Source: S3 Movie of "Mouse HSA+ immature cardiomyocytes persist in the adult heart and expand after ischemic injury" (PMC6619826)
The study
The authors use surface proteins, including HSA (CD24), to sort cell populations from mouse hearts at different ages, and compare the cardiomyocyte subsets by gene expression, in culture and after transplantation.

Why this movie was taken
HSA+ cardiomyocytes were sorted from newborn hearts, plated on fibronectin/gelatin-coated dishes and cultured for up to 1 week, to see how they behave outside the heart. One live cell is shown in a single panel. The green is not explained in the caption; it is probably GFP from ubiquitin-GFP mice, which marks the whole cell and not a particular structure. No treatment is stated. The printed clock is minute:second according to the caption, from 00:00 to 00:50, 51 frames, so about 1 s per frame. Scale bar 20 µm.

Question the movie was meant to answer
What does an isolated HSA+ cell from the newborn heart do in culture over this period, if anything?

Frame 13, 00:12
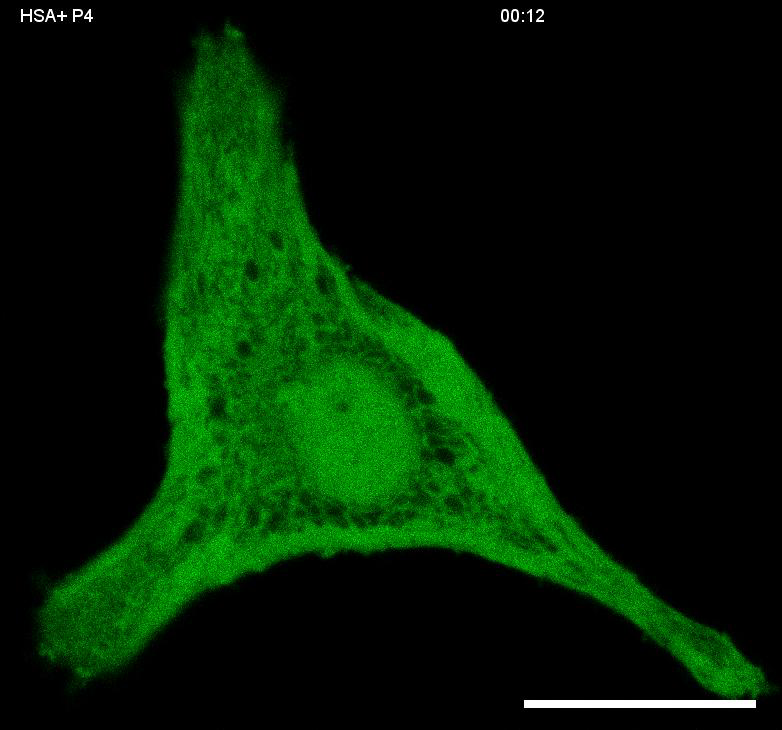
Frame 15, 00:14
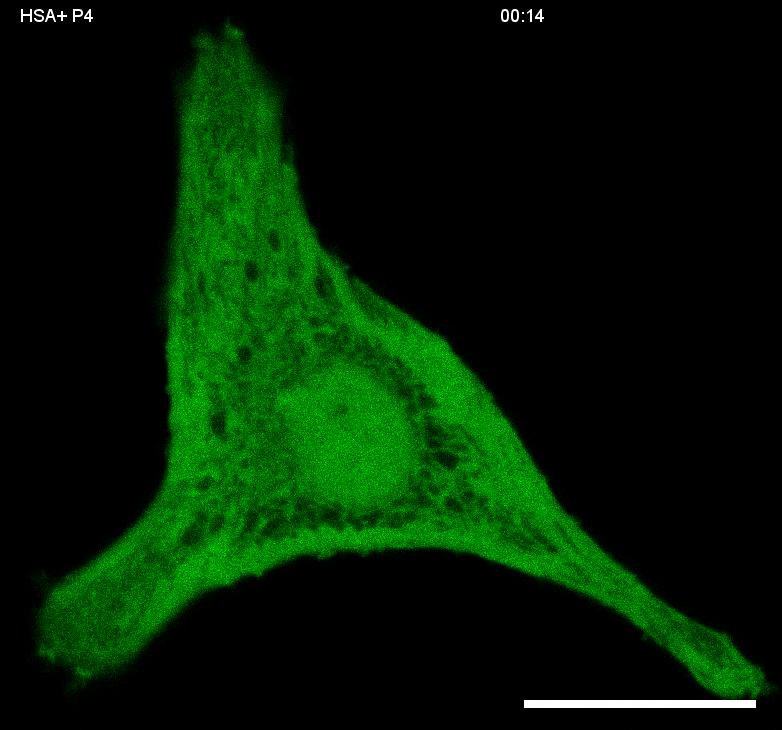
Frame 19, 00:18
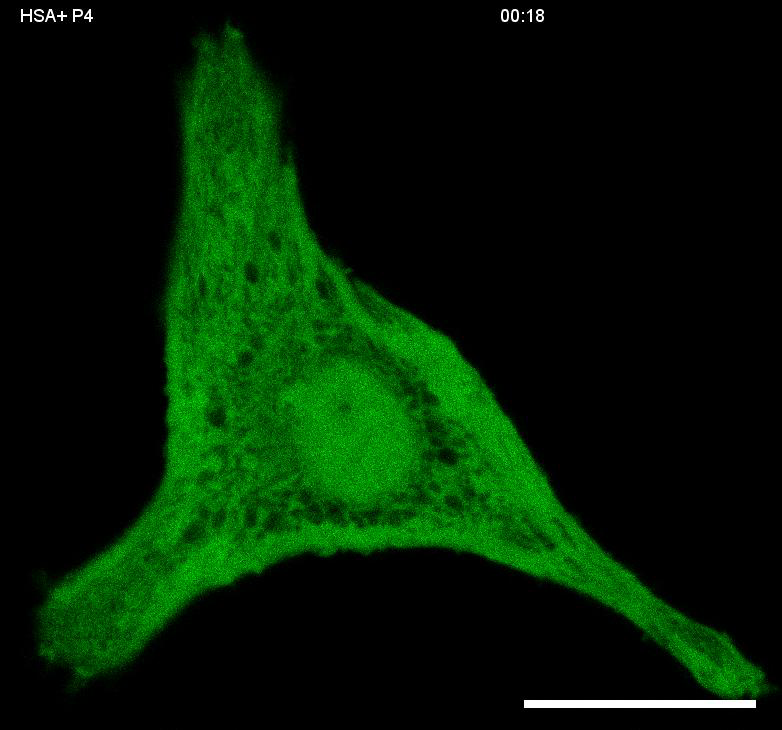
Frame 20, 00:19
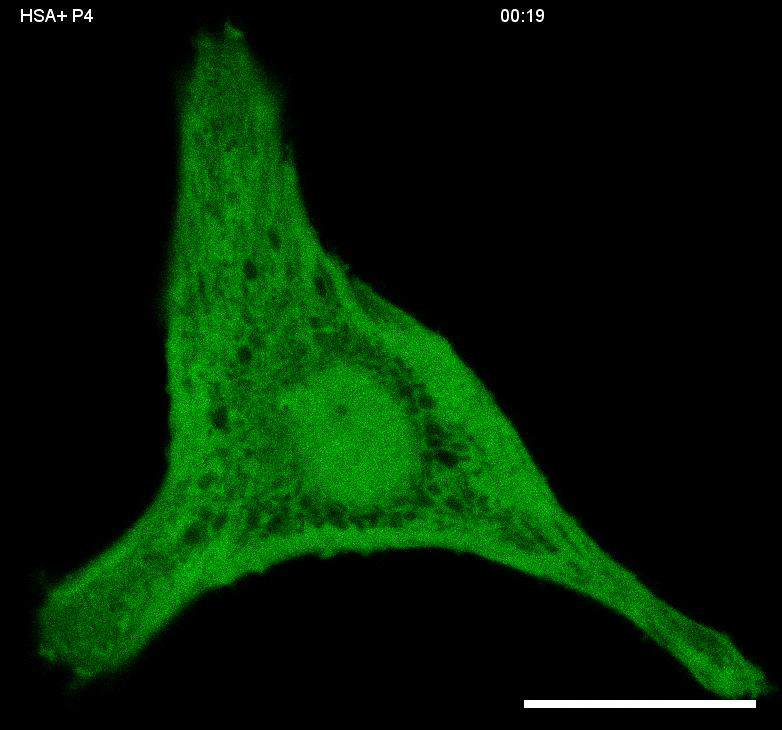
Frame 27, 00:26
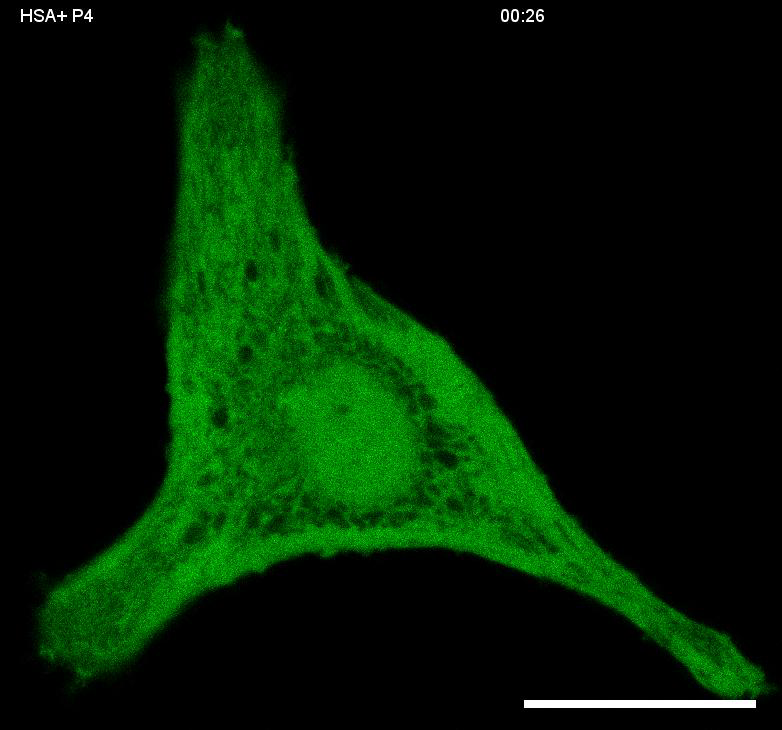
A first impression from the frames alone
Single frames may each hold a time record of one beat: movement starting or ending partway through the scan. Seen: in 00:11 and 00:43 the cytoplasm nearer the broad arm is still while the lower cell is already displaced. In 00:36 and 00:50 the lower cell is back at rest while the region around the nucleus and the upper opposite flank is still displaced. In 00:33 and 00:44 the outer flank, nucleus and far side change direction at nearly the same distance from the broad arm's tip. Inference: if lines are scanned from the broad arm downward, the first pair shows onset during the frame and the second shows relaxation during the frame. The apparently regional contractions could then be one whole-cell beat shorter than a frame, with its time course written down the image. Real regional asynchrony, or a calcium wave running along the same axis, would look similar.

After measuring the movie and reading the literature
Slow scanning alone cannot explain patchy heart-cell beats
In single pictures of one beating newborn heart cell some parts have moved while others are still; slow line-by-line imaging may well contribute, but one identical beat repeated each time cannot account for it, because the left and right sides recorded on the same lines move in different proportions from one picture to another.

The tests that would settle this cannot be run: the scan's line time and direction are unknown, and the cell was not imaged with a rotated scan or a fast camera. All statements concern one cell and 18 active frames.

The cell is a three-cornered, GFP-filled heart muscle cell pinned at its tips, twitching irregularly. The reader's pictures are real in all six frames named. In frames 12 and 44 the upper cell is at rest and the lower cell has moved; in 37 and 51 the opposite; in 34 and 45 movement reverses at about rows 430-460 over most of the width, lower at the right flank.

Could this be one short beat written down the picture by a slow scan? The principle is established. Its strong form fails here. If every beat had one shape, two places on the same row would always move in the same proportion, and one pattern would explain about 96% of strip movement in simulations. The movie gives 56-58%. On the same rows, frame 15 moves left but not right, and frame 31 right but hardly left. The lower left moves up in frame 36 and down in frames 34 and 45.

A weaker form survives. Movement is organised by rows more than by columns. Random changing patterns without scanning reached that preference in 0 of 60 simulations; with scanning, in 6 of 60. I therefore favour a mixture: contraction patterns that change, each also spread over the scan. This is inference.

Several results go against a scan part. The order of active rows in successive frames does not support it (5 of 7 first pairs, but p=0.58 over 10 pairs). Start lines tilt by 60-70 rows. Noise shows no fast axis. Simulations from this cell's own patterns also favour rows without scanning. Against a general regional reading, two bright-field cells, with small movements, were more uniform: one pattern explained 75% and 68%, against 32% here.

The paper reports only that such cells beat. Fig 4F, S6 and S7 Figs and the three supplementary tables show no timing, and the Methods passages read describe a different acquisition. Labels and Fig 4F indicate that this is the P4 cell.

What remains is a caution: neither beat timing nor wave direction should be read from this movie.

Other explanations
1. Regional contraction or a wave along the arm-to-margin axis, with no important scan effect: about 33%. For: 2 reversal lines and the start lines bend with the cell; own-pattern simulations. Against: 0 of 60 random-pattern snapshots show the row preference; two bright-field cells look more uniform. Calcium was not imaged.

2. One stereotyped whole-cell beat written down the scan (strong form of the claim): about 5%. For: row preference alone fits it (10 of 30 one-pattern scanned simulations reach it). Against: 56-58% explained instead of 96%.

3. Stage jolt or drift: below 2%. Against: tips nearly still, and unequal movement on the same rows.

4. Focus change, duplicate frames, compression or tracking error: about 5%. Against: quiet frames measured the same way give 0.21 px²; no duplicate frames. Focus change was not separately measured.

Repeated patterns (frames 5 and 19, 34 and 45: cosine 0.93) fit either regional contraction or a repeated scan phase and do not decide.

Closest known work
Nearest, PMC4428079 (opened): review stating that laser scanning of moving heart tissue distorts single frames because points are recorded in sequence. Same principle; it concerns in vivo hearts. What is left here is only a test on one cultured cell showing that a single repeated beat is not enough.
PMC13289718 (search opening only): rolling-shutter distortion in scanning instruments and its correction; no heart cells.
PMC5852542 (search opening only): spontaneous calcium waves in isolated ventricular myocytes; a lead for regional contraction, no calcium measured here.
PMC9013801 (search opening only): sarcomere-length variation within single cardiomyocytes; different measurement.

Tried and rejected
- Displacement-gradient anisotropy: ratios near 1 everywhere, dominated by tracking noise.
- First strip-angle test: flow too noisy; repeated.
- Own-pattern simulations without scanning: partly circular; replaced by random patterns (a first attempt, a check, returned nothing).
- Order of active rows between frames: p=0.07 over 8 pairs, but p=0.58 once frames 1, 2 and 6 were added. Withdrawn as support.
- Repeated patterns as proof of anatomy: random phases of one beat can also repeat.
- Noise spectrum for the fast axis: no decisive sign.
- S4 and S2 as controls: not scanned counterparts, and displacement near 1 px or less.

